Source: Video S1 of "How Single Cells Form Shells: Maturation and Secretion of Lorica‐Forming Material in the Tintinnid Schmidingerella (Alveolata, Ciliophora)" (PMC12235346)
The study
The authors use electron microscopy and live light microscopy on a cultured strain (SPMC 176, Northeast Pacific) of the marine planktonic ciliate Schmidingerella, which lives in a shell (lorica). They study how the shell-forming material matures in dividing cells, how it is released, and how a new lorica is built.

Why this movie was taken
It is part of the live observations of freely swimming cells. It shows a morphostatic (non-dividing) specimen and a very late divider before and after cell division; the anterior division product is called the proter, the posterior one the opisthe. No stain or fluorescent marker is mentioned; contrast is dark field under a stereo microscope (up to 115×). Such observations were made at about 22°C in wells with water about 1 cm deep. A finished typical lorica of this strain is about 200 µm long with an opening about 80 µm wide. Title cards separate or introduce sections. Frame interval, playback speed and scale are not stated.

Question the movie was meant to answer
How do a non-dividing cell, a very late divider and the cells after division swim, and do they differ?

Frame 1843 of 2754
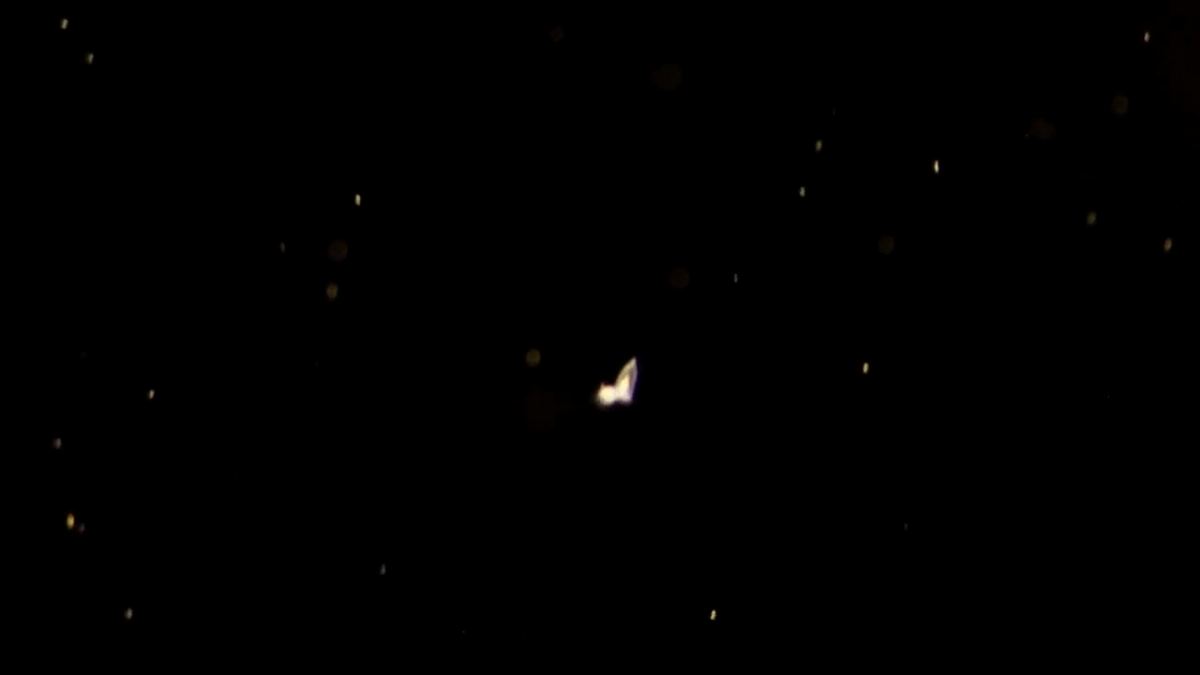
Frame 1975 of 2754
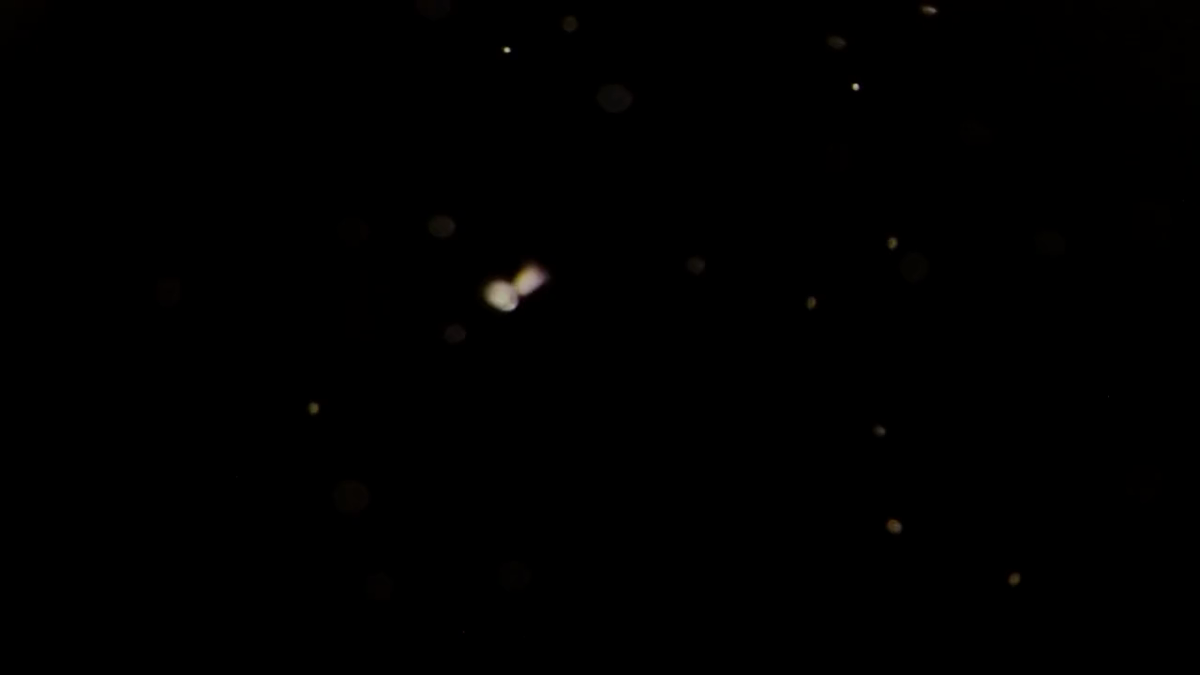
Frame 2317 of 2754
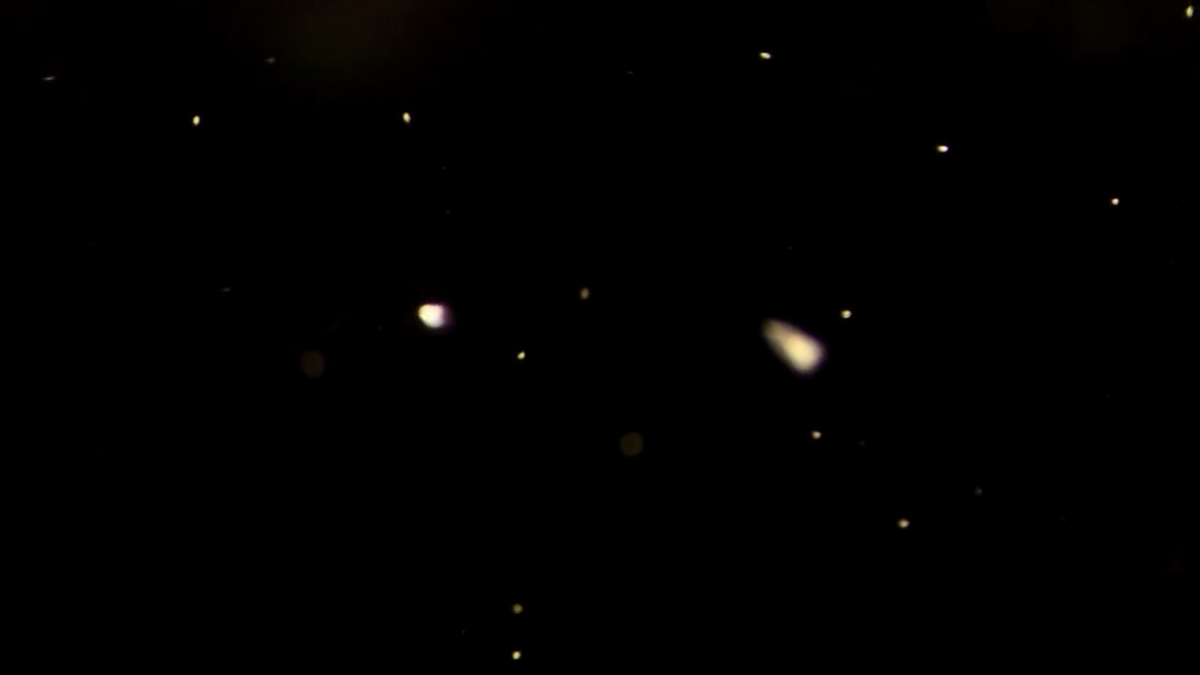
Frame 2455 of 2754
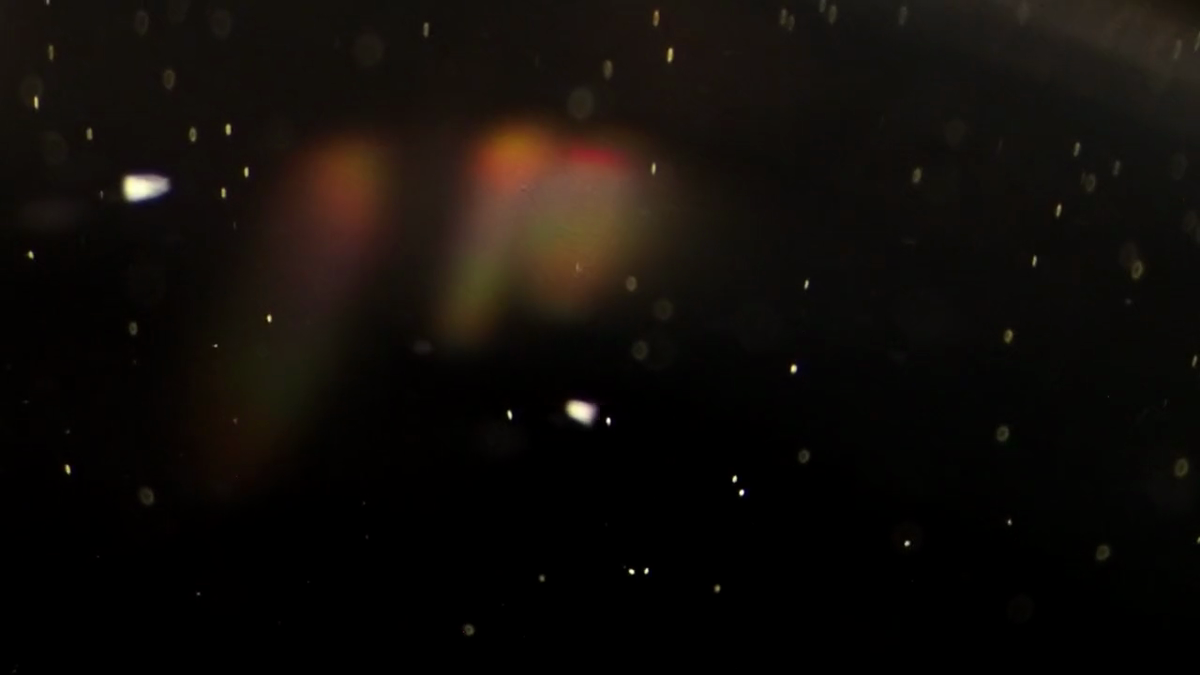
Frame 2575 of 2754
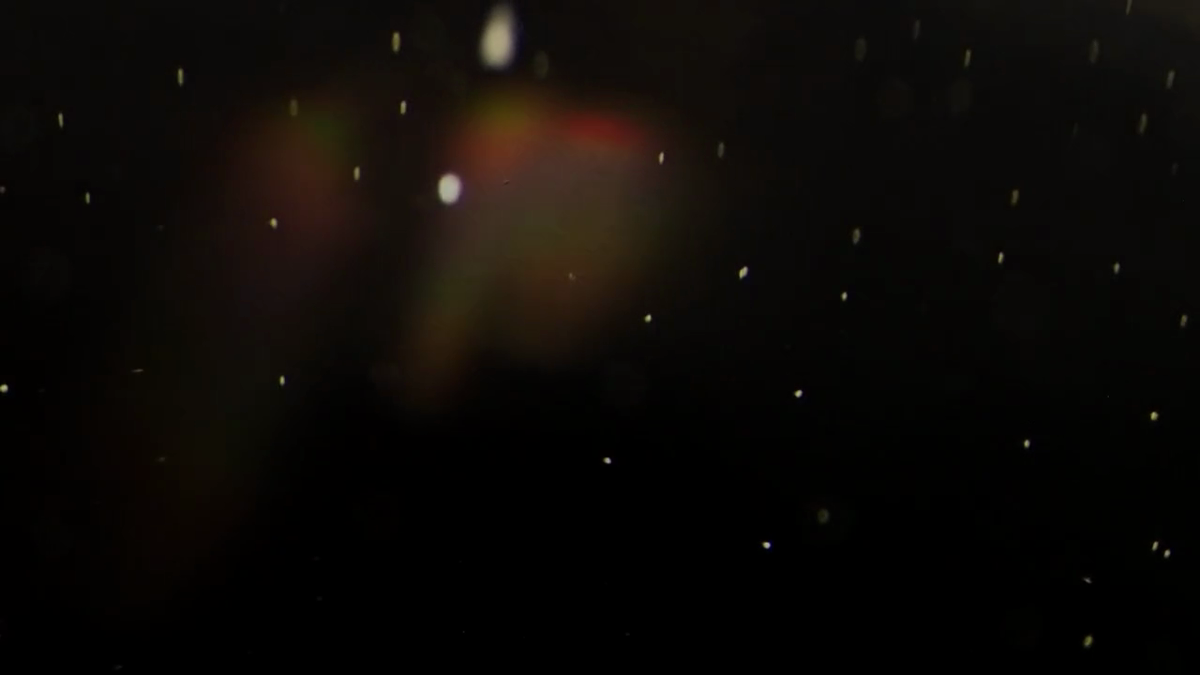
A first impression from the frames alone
The daughters part, come together again, and only then separate for good. A dark gap is plain at frame 2161, with the two bodies still roughly in line. My notes record it widening to about 0.4 lorica length, closing to overlap or contact near 2181-2191, and reopening permanently from 2196. Free swimmers with outward-facing membranelles should move apart at once, so the return suggests an extensible strand too thin to scatter visibly. A dorsal cytoplasmic bond is the last known connection in fixed very late dividers (PMC11853588). A stretching tether in living cells is inference; overlap in depth or a chance re-approach is also possible.

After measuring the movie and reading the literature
Sister cells part, rejoin, then separate for good
In the one division filmed here, the two daughters of a shelled ciliate drift apart and come back together twice before leaving for good; a thin strand of cytoplasm, unseen in this film but visible in 1 of 3 divisions in the paper's close-up movie, probably still joined them.

When this ciliate divides, the rear daughter keeps the old shell and the front daughter climbs out and must be cut free. The first reader saw the two part, meet again and then leave, and suggested a stretching tether too thin to see.

The movement is real in the one division filmed. At a fixed threshold the gap goes 10, 15.5, 6.8, 3.5, 23.6, 22.3, 13.2 px over frames 2146-2176; the bodies merge at 2181-2191; the gap then grows to 116 px by 2211. From 2216 to 2436 the centres stay at least 160 px apart. The widest early gap is 0.39 lorica lengths. There are two open-close cycles, not one, and frame 2161 is nearly closed. Overlap in depth contributes to the closing, since at 2186 the front daughter cannot be distinguished.

Whether a tether joined them cannot be settled from this movie. No strand is seen: the gap is black at 2166-2171. Shared swimming does not help either: 4 of 6 steps in the gap phase are aligned, against 24 of 47 after separation, and stricter drift filters give the same picture. A null built from the later motion keeps separate cells this close in 10% of placements. A fixed hinge was not found.

The support comes from Video S4. In 1 of 3 divisions there (specimen 1), living daughters are joined by a strand so fine that its middle nearly disappears even in interference contrast; it snaps between frames 267 and 274 and leaves a bent stub. By eye it spans about half a lorica length, enough for the gap here. The same daughters sat closer a little earlier. Specimen 3 showed no long strand and specimen 2 a shorter one inside the lorica. All three were unable to swim freely.

I therefore judge a persisting strand the likeliest reading, about 65%, with chance closeness of already separate cells as the main rival, about 28%. Stretch is seen in S4 specimen 1; recoil is untested, and a slack leash would do the same.

The source paper already reports the narrowing dorsal strand and says back-and-forth swimming seemingly aids separation. Figures 6 and 7 show the strand while still thick, and S4 shows its rupture. PMC11853588 reports the bond in fixed cells. What is left is the gap record of one free swimmer: a small detail of a described process. Faster, higher-magnification filming of free dividers would be needed to test recoil.

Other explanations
1) Already separate, staying close or re-approaching by chance or similar swimming: about 28%. For: black gap; the motion is not distinguishable from free swimming; null 10%; the opisthe also swims opening-first. Against: no return below 160 px from 2216 to 2436; S4 specimen 1 shows daughters still joined at comparable distance.
2) Constant contact, with the gap only a projection of a neck: about 5%. Against: a black gap of 0.39 lorica lengths between sharply seen side-on bodies; projection shortens gaps. Overlap in depth does, however, explain part of the closing.
3) Threshold, exposure or splice artefact: under 2%. Same order at three thresholds; particles move continuously through 2146-2196.
4) Another thread, such as mucus or extruded material: not separable; counted within the tether reading only if cytoplasmic, otherwise a few per cent.

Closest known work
PMC12235346 (source; opened, passages): same strain, dorsal strand, back-and-forth swimming thought to aid separation, strand stretch and rupture filmed in S4. Left as new: only the gap time course of one free swimmer.
PMC11853588 (opened, keyword passages): very late dividers 'only connected by a dorsal cytoplasmic bond' in stained fixed cells; no live stretching in those passages.
PMC6055699 and PMC3343096: seen only as search results, not opened.
Six searches of titles and abstracts gave no other paper on tintinnid daughters re-approaching before the final break.

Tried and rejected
Strand search by gain 8, log scale and cross-gap profiles: nothing found. Motion-coupling test: came out against using shared steps as evidence; my earlier emphasis on them is withdrawn. Median relative step is smaller in the gap phase (21 px, n=6) than after (33 px, n=48), but the proter also swims faster afterwards (median 37 against 25 px per 5 frames), so this does not show a tether. Random-direction null 9.5% and block null 10%: neither rejects chance. Neck brightness by merging threshold failed from 2071 on; not used. Fixed-hinge test inconclusive. S4 strand length by eye only. From 2196 the lorica is end-on or defocused, so its computed direction is unreliable. Frame interval unknown, so no real speeds.

